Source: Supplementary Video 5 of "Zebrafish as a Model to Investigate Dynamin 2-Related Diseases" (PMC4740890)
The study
The authors use zebrafish to study dynamin-2, a GTPase that mediates membrane fission. They knock down zebrafish dnm2a with morpholinos and, separately, inject one-cell embryos with human DNM2 mRNA, either wild-type or carrying a mutation that causes centronuclear myopathy (CNM, R522H) or dominant intermediate Charcot-Marie-Tooth neuropathy (CMT, G537C). They then examine movement, muscle and motor neurons.

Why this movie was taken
It belongs to a set of three touch-evoked response tests at 48 hours post fertilization (wild-type, CNM and CMT mRNA). By its caption number and file order, this one shows an embryo injected with the CNM-mutant (R522H) mRNA; no label in the supplied frames confirms it. The dose chosen for analysis was 200 pg per embryo. In the test, a needle gives a gentle stimulus at the tail. Single greyscale view, with no fluorescent marker described. Frame interval, playback speed and scale are not given.

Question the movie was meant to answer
How does an embryo given this mRNA move, if at all, when it is touched, and what path does it take?

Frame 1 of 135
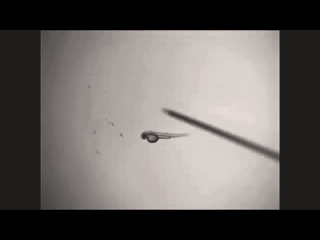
The embryo is at rest, a 48-hour zebrafish whose escape circuit has not yet visibly been triggered. It lies roughly side-on, with a compact head, a large round yolk still feeding it, and a straight, tapering trunk and tail; the needle is beside the tail but does not appear to touch it.

From other work, touch on the tail at this age excites Rohon-Beard sensory neurons in the spinal cord, which recruit spinal interneurons and hindbrain reticulospinal cells. Motor neurons on one side then fire, acetylcholine depolarises the muscle fibres, and T-tubules carry that signal inward so the sarcoplasmic reticulum releases calcium. A fast bend follows, then alternating left-right contractions push the fish away.

The R522H change, presumably carried by this embryo, lies in dynamin-2's membrane-binding PH domain. CNM mutants are generally thought to make dynamin assemblies overactive or too stable, damaging T-tubules and so excitation-contraction coupling; synaptic defects could add to this. The touch tests the whole chain at once, so weak swimming alone would not identify the faulty step.

The straight axis argues against gross bending of the body as a mechanical handicap, but a resting posture says nothing about muscle strength, and fibres and synapses cannot be resolved here.

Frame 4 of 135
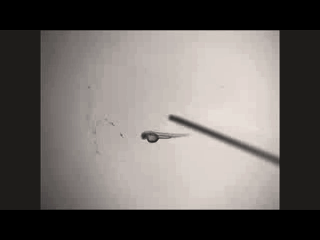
The embryo is still at rest: its trunk and tail hold the same straight posture while the needle moves closer to the tail. A narrow gap still separates them, so the touch-sensitive endings in the tail skin have probably not been stimulated yet, and this stillness cannot be counted as a failed response.

The quiet posture is also what would be expected of a healthy fish. In other work, the spontaneous coiling of the first day has largely faded by 48 hours, and the spinal motor circuit mostly waits for sensory drive. The approaching needle must push some water toward the tail, but no bend follows; that flow may be too weak, or the hair cells that sense it still too immature, to trigger an escape. Nothing so far tests whether the presumed R522H dynamin-2 has impaired synapses or excitation-contraction coupling.

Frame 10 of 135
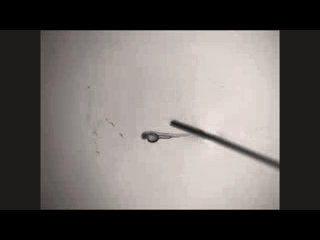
The embryo's touch pathway may be receiving its first stimulus now, but no motor output is visible. The needle shaft has closed the gap and meets or overlaps the tip of the tail, while the head, yolk and trunk stay in place and the body axis shows no bend. Overlap in this flat view does not prove contact, since the needle could lie above or below the tail.

If the skin has been pressed, Rohon-Beard endings in the tail fin would be the first cells to fire. In other work the bend follows such a touch within tens of milliseconds or less, so one frame of apparent contact is too little to call a failed or delayed response. The picture also seems to refresh only about every third frame, which further blurs any latency. The stillness therefore cannot yet be assigned to sensory neurons, synapses or muscle, or to the presumed R522H dynamin-2.

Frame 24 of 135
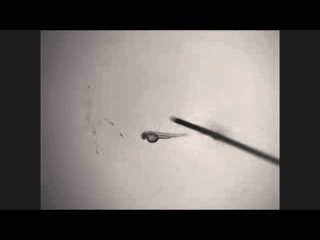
The embryo stays at rest throughout this interval: its head, yolk and trunk hold their place and the tail never bends, so no motor neuron volley strong enough to move the body is visible. The needle lies across the tail tip for several pictures, then ends just clear of it, and the uncovered tip is back where it was, not pushed aside.

The apparent contact in the last note now looks more like overlap at different depths. A bright distortion marks where the shaft crosses the water surface, and it sits well behind the tail crossing, so the part of the needle over the tail is probably already submerged. Its height above or below the tail remains unknown. If the skin was not pressed, the Rohon-Beard endings were not excited, and the silence downstream is expected.

A light brush that stayed below the firing threshold, or a real touch that failed to evoke movement, cannot be excluded. Because delivery of the stimulus is uncertain, this stillness is not evidence of weak synapses or poor excitation-contraction coupling from the presumed R522H dynamin-2.

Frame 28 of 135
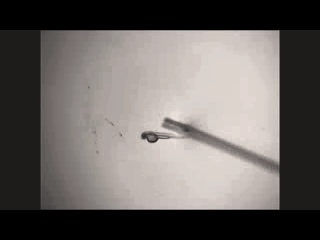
The embryo's tail is now being mechanically stimulated, probably for the first time. After several frames without change, the needle sweeps abruptly onto the tail, and the distal tail, which had tilted slightly toward the needle, now lies a little to the far side, while head and yolk hold their place. The needle's doubled outline indicates motion within this exposure, so the exact moment of contact is unclear.

A small shift in the direction of the push, confined to the tail, is most simply passive: the needle or the water ahead of it moves the thin tail. The embryo lies side-on with the needle on its dorsal side, so this shift is ventral. The left and right myotomes that drive an escape would instead bend the tail mostly toward or away from the viewer and shorten its outline, and the rostral trunk shows no sign of that yet.

Rohon-Beard endings there have probably been deformed enough to fire. The test of synapses and excitation-contraction coupling therefore starts about here, and whether trunk bending and displacement follow is what matters.

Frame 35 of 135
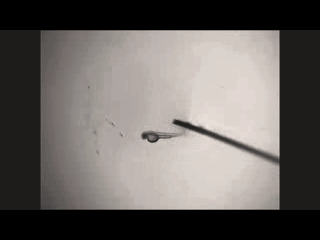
The embryo's tail has now been deflected, but no escape bend or swimming has followed. As the needle moves over the tail and then draws back, the distal tail swings from the far side toward the needle, stays curved that way briefly, then eases into a shallower tilt. The head and yolk stay essentially in place.

Because the tail follows the retreating needle, the simplest reading is passive: the shaft or the water it pulls drags the thin tail, and elastic recoil adds to the swing. The curve is dorsal in this side-on fish, not the left-right direction in which its myotomes normally bend it. In other work, even posterior Rohon-Beard neurons evoke a clear trunk turn, smaller than that from anterior ones (in 30-34-hour fish, PMC4904276), usually followed by alternating strokes; neither is visible here.

Rohon-Beard endings have probably been stimulated, so the lack of propulsion now begins to matter. Without a known frame interval, and with the needle still near the tail, it could be a delayed, weak or subthreshold response, and does not single out nerve, synapse or muscle.

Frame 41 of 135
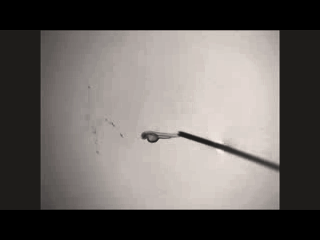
The embryo is receiving a second, probably firmer touch and has not yet answered it. Its tail first relaxes from the tilt left by the earlier pass toward the straight resting line, without overshoot or alternating strokes. That fits passive recoil of a thin, elastic tail around the notochord as the needle's drag ends, and weakens the idea of an active contraction.

The needle then swings back and its tip covers the distal tail. The bright water-surface distortion now sits farther back along the shaft, so more of the needle is probably submerged and real contact is more likely than before. Rohon-Beard endings there should be pressed, but the visible trunk stays straight and the head and yolk hold their place; a small flick of the hidden tail tip would be missed.

The first stimulus has thus produced no visible propulsion. That could reflect weak sensory drive, synapses or excitation-contraction coupling, or simply too light a touch. The new contact is too recent to judge.

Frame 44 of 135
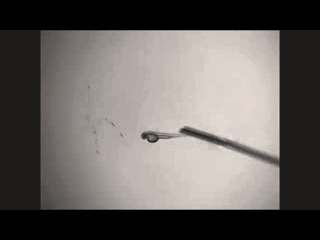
The embryo has still not answered the second touch. As the needle sweeps sideways off the tail, the uncovered distal tail lies almost straight in line with the trunk, and the head and yolk have not moved. No sustained bend was therefore hidden under the shaft, although a flick that began and ended between refreshed pictures could have been missed.

The tail did not trail after the needle this time, as it did on the earlier pass. That makes my description of this touch as probably firmer less secure: the tip may have lain over the tail or only brushed the skin, deforming few Rohon-Beard endings.

If those endings did fire, the motor command either did not recruit enough motor neurons or failed to produce visible contraction. Impaired synapses or T-tubule coupling under the presumed R522H dynamin-2 would fit, but so would a subthreshold touch. The needle is still moving, so a late response remains possible.

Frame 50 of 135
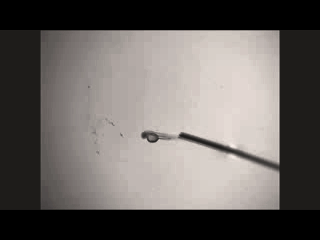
The embryo's tail is being touched again, and its distal part may now be moving, though no escape is established. The needle swings back until its tip lies on the tail axis. The tail just ahead of the tip, a crisp line until then, turns pale and smeared, while the head, yolk and front of the trunk hold their place.

Such a smear would fit a thin tail moving during the exposure. The needle pushing it is the simplest cause, but motor neurons starting to drive a fast tail contraction would look much the same, and image compression could also soften so thin a structure. A strong escape would be expected to bend the trunk and swing the head, and neither is visible yet.

Rohon-Beard endings at this spot are probably being pressed. Whether the tail keeps moving after the needle leaves should separate muscle activity from a push; until then, this says nothing firm about synapses or excitation-contraction coupling.

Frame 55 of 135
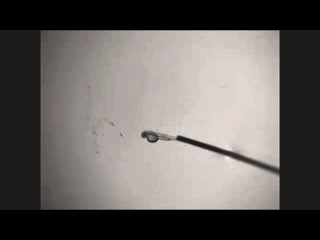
The embryo's tail is being carried slowly by the needle, and still no escape has started. The tip stays at the distal tail and creeps toward the yolk side and slightly headward; the trunk and tail tilt the same way, keeping the tail at the tip, while the head and yolk stay essentially fixed. This shared movement suggests real contact, or at least close coupling through the water, and a passive bend behind the anchored front of the body. The tilt is ventral in this side-on fish, where left-right contraction would act mostly in depth, and an active escape would be expected to outrun the needle.

The tail outline sharpens again without a rapid stroke, so the earlier smear now looks more like a push or image softening than the start of a contraction.

Rohon-Beard endings here are probably under pressure, yet slow pressing may excite them less than a brisk tap. Unresponsiveness is becoming more plausible, but it does not show whether sensory drive, synapses or muscle coupling limits this embryo.

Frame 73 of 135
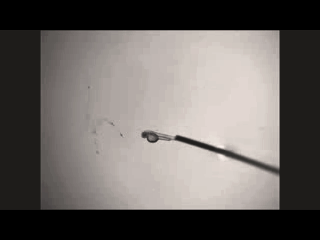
The embryo stays unresponsive through the longest spell of apparent contact so far. The needle tip advances headward along the tail, pauses, then eases back slightly. Throughout, the trunk and visible tail keep their gentle tilt, and the head and yolk do not shift, so neither a sustained bend nor swimming follows.

The body is not shoved forward as the tip advances, so the needle probably slid along or over the tail instead of pressing its end. That makes the real force on the skin uncertain, and a twitch of the hidden tail tip could be missed.

In other work, Rohon-Beard touch responses are mostly brief and fade under steady pressure, so the tip's onset and movement are the effective stimuli here, and holding it in place adds little. Several such stimuli have now failed to evoke propulsion. This fits a weak touch response under the presumed R522H dynamin-2, through synapses or excitation-contraction coupling, but a repeatedly subthreshold touch or habituation remains possible.

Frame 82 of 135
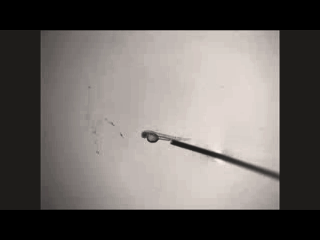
The embryo has come through the long contact without responding. Its posture holds while the needle tip rests on the tail, and when the needle then slides off toward the yolk side, the uncovered tail lies extended and nearly straight beside the shaft, with head and yolk still in place. No sustained bend was therefore hidden there, though a brief twitch could have been. The tail hardly follows the needle, so it was probably brushed or only overlapped, not held firmly.

The sideways sweep is a fresh moving stimulus that could fire Rohon-Beard endings, but no stroke is visible yet.

The tail keeps its full resting length in this view. A left-right bend, which in a roughly side-on fish would carry the tail toward or away from the viewer, should have shortened it. This supports passive deflection throughout the contact, but does not locate a defect in synapses or excitation-contraction coupling.

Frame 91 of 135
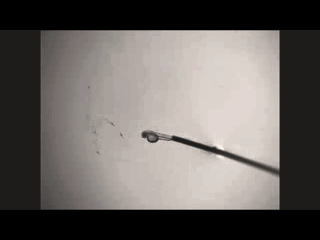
The embryo did not answer the previous sweep: for several frames afterwards its uncovered tail lies still and extended beside the shaft, with head and yolk fixed. This was a useful window, because the tail was in view and the needle almost motionless, so even a modest delayed bend should have shown.

The needle then swings back across the tail and covers its distal part, with the tip over the body some way behind the yolk. The short stretch of trunk still visible stays straight and the head does not turn, so this renewed stimulus has not yet evoked an escape either. If the skin is pressed, Rohon-Beard endings along the covered tail could fire, but contact remains uncertain and a twitch under the shaft would be hidden.

Repeated silence would fit weak transmission or excitation-contraction coupling under the presumed R522H dynamin-2, but it is not specific to the mutant. In the companion test, the embryo given wild-type mRNA also keeps still while the needle lies on or beside its tail for about 50 frames before it reacts. Light or missed contact is therefore a good explanation, and general ill health is another that cannot be excluded, because heartbeat is not resolved and this embryo has shown no movement clearly its own.

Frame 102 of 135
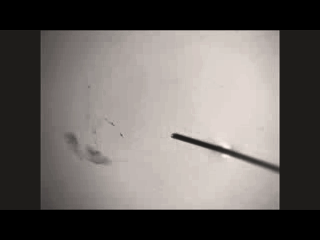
The embryo has now escaped. It is at rest in one picture; in the next it has left the covering needle, and within two refreshes it has crossed roughly two of its visible body lengths, first headward and toward its former yolk side, then curving back the other way. A few frames earlier the needle had shifted toward the yolk side and the whole fish, head included, was nudged the same way, the best sign of firm contact so far. The needle jerks back toward the dorsal side in the same refresh as the departure. The fish goes elsewhere and much farther, so muscle, not a push, powers this movement.

The Rohon-Beard endings were probably driven past threshold by that nudge or by the jerk; their order relative to the first bend is not resolved. The spinal and hindbrain circuit, neuromuscular synapses and excitation-contraction coupling all work well enough for fast propulsion. This argues against general ill health, and the earlier touches were probably too weak or missed the skin.

The presumed R522H dynamin-2 therefore does not abolish the response, though reduced force or endurance remains possible. The fish appears as paired, faint smears, probably successive positions blended together. The first lies near the resting place, compact and set toward the yolk side, with a faint tail still reaching the needle; it may catch the initial bend, but its outline is too smeared to be sure.

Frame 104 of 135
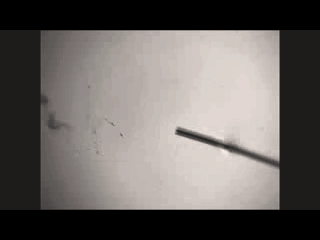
The embryo is still swimming, and its spinal circuit is probably still driving alternating left and right muscle contractions. A fish this small loses speed quickly to water drag once its tail stops beating, so its continued travel far from the needle is unlikely to be coasting from one initial bend. The needle makes a further move only after the fish is well away, and cannot be pushing it.

The path keeps curving in the same direction as before, carrying the head to the edge of the field. If the faint paired bodies are evenly spaced in time, the first steps of the escape were the longest, about 0.7 body length, and the steps have now settled near 0.5. That fits an initial burst giving way to steadier swimming, and gives no sign of failure. In the earlier of the two images, the tail trails at an angle to the head, which fits a tail stroke or a turn, but individual beats cannot be resolved.

Synapses and excitation-contraction coupling therefore support more than one brief twitch under the presumed R522H dynamin-2. Mild weakness remains possible, and without a time scale the speed cannot be given in real units.

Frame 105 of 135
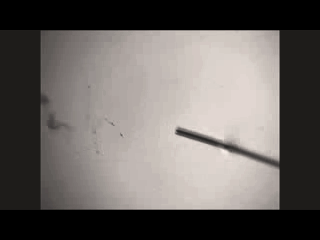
The embryo shows no new movement here, and this tells us nothing about whether its muscles have stopped. The two faint body images near the edge of the field keep the same positions, spacing and trailing tail, and the needle is unchanged too. A fish that had really paused should settle into one sharper outline, so this is most likely a repeat of the last picture, in keeping with the roughly every-third-frame refresh noted earlier.

The spinal circuit is therefore probably still driving the swim, but this frame cannot confirm that. It gives no evidence of early fatigue, failing synapses or poor excitation-contraction coupling under the presumed R522H dynamin-2. With the head already at the edge, the embryo may soon leave view, so how long the swimming lasts may not be measurable.

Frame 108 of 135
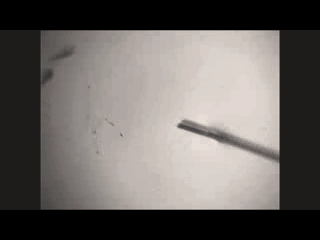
The embryo is still swimming and has turned back into the field, so its spinal circuit is probably still driving rhythmic tail strokes. After two more unchanged frames, the picture refreshes with the fish well farther along a smooth arc: one faint body lies at the edge, and the next is directed inward, its broad head leading and its tail tapering behind.

The last four body images fall at roughly even steps, which supports reading them as successive positions and shows no obvious slowing. Synaptic transmission and excitation-contraction coupling are therefore holding up under the presumed R522H dynamin-2, at least over this short swim. My expectation that the fish would leave view was wrong.

The steady turn in one direction suggests stronger or longer contractions on one side. That could be ordinary steering, deflection by an unseen dish wall, or a left-right imbalance in motor drive or muscle force; one path cannot separate these.

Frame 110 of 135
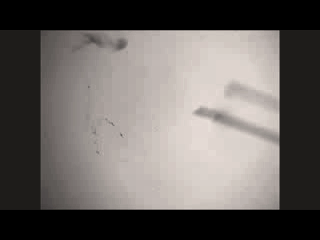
The embryo keeps swimming and keeps turning the same way, so its spinal circuit is probably still sending motor bursts down the trunk without any further touch. After one unchanged frame it appears well along the arc, its head now pointing roughly opposite to its resting direction, while the needle is being withdrawn far away. The needle also shows two separate outlines, which strengthens the reading of the paired bodies as successive positions of one fish.

The latest steps between successive body images are about 0.6 body length, similar to the last ones or slightly longer. There is no sign of fatigue, so synapses and excitation-contraction coupling still sustain propulsion under the presumed R522H dynamin-2. The merged outlines look kinked, which could be a tail stroke or simply overlap.

The path is becoming a loop. Stronger contraction or drive on one side is possible, but a curved dish wall or ordinary steering could also produce it, and a single swim cannot show whether the mutant is responsible.

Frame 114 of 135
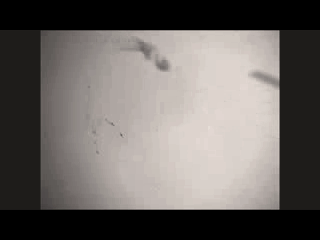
The embryo is still propelling itself along its looping path, so spinal motor bursts are probably still reaching the muscle well after the touch. After three frames without real change, it reappears farther along, its head now aimed back into the open field, toward the side where the needle had been. The needle is almost withdrawn, so neither contact nor pushing sustains this swim.

The last two steps between body images, about 0.5 body length each, are similar to each other but somewhat shorter than the one before. If the merged images are evenly spaced in time, the fish is slowing mildly. Drag with weaker tail beats, the normal waning of a swim bout, or early fatigue under the presumed R522H dynamin-2 would all fit.

The fish runs almost straight for one step and then turns the same way again as it moves inward. A turn continued away from the edge makes my dish-wall explanation less likely and leaves steering or uneven left-right motor drive or muscle force. The overlapping, kinked outlines still hide individual tail beats, so these cannot be separated.

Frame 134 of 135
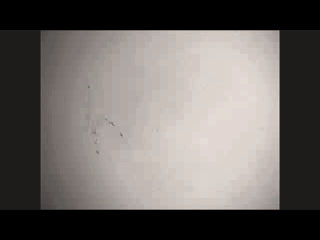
The embryo swims on across the whole field and out of view, so its spinal circuit was probably still driving tail strokes long after the touch. With the needle gone, it heads inward, crosses the middle on a nearly straight run, bends again in the same direction and leaves at the edge opposite its earlier turn, tail last. The field then stays empty, so the end of the bout is not recorded.

Steps between successive body images stay near 0.5 body length, shortening only slightly near the exit, so the mild slowing I suggested did not become clear fatigue. Synapses and excitation-contraction coupling thus sustain a swim of at least nine body lengths under the presumed R522H dynamin-2.

The one-way wide arc could be steering or a modest left-right imbalance in drive or muscle force. The embryo given wild-type mRNA in the companion test also reacts only after long apparent contact, so poor contact best explains the earlier silence here. That fish then moves about one body length between body images, against 0.5 to 0.7 in this one. This would fit weaker propulsion with the CNM mRNA, but it rests on one fish each and on the unproven assumption of equal timing.

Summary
In a touch-evoked escape, Rohon-Beard sensory neurons excite hindbrain and spinal circuits, motor neurons release acetylcholine, and T-tubules convert muscle excitation into calcium release and contraction. Dynamin-2 could affect synaptic vesicle recycling or T-tubules in this chain. Times are frame numbers because no interval is given.

The embryo rested from frame 1. From frames 28 to 99 the needle repeatedly reached or overlapped its tail, but the small dorsal or ventral tail tilts (as at frames 33 to 35) were probably passive, and no propulsion followed, even during the long apparent contact around frame 73. At frame 96 the needle nudged the whole fish, head included, toward its yolk side. At frame 100 the embryo had left, in the same refresh in which the needle jerked the other way. It reached the edge of the field by frame 104, turned back by frame 108 and headed inward by frame 114. It then crossed the field, bent again in the same direction and was gone by frame 128. Propulsion was therefore active and sustained, although individual tail beats were not resolved.

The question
This embryo, presumed to carry R522H mRNA, can swim when touched, but only after several apparent touches without a response. It moves headward, follows a wide arc at the edge, returns across the field on a nearly straight run and bends the same way before leaving, a path of at least nine body lengths. The movie answers the question partly. Frames 100 to 127 show clearly that it swims and roughly where it goes; frames 28 to 99 show the missing responses, but uncertain contact prevents calling them failures. Real speed, latency, tail strokes and the end of the swim cannot be measured. The authors' supplement calls this response defective. In the companion movies, the wild-type-mRNA embryo also waits through about 50 frames of apparent contact, then leaves the field within a few frames, while the CMT-mRNA embryo waits too and stops after a short swim. One fish each suggests an order of strength but cannot prove a CNM deficit.

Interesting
First, the response looked nearly all-or-none: no clear active movement, then a long swim. Weak muscle alone would more likely give feeble movements to each effective touch. A raised sensory or circuit threshold is possible, but poor contact is likelier, because the wild-type-mRNA embryo is just as still before its escape and this fish left soon after the needle first clearly moved its whole body. Confidence is moderate. Calibrated touches with Rohon-Beard calcium imaging, beside wild-type-mRNA siblings, would test this.

Second, after a brief start toward the yolk side, the path's main turns all went the other way. Steering or the dish could cause this, as could uneven motor drive or muscle force, perhaps from uneven mRNA inheritance. I am fairly sure of the turns, but unsure of the cause. Repeated trials with high-speed tail tracking and paired left-right motor recordings would help.

Third, swimming outlasted the touch. Steps between body images were about 0.7 body length at the start, then stayed near 0.5 to 0.65, shortening slightly by the exit. This suggests that synapses and calcium release can sustain one bout. The wild-type-mRNA embryo moved about one body length per step, so any deficit may lie in force or speed, not in endurance. Confidence is low, because equal timing between the movies is assumed. Repeated trials with a known frame rate and muscle calcium imaging could separate force from fatigue, while measuring mutant protein at 48 hours would show whether it persists.

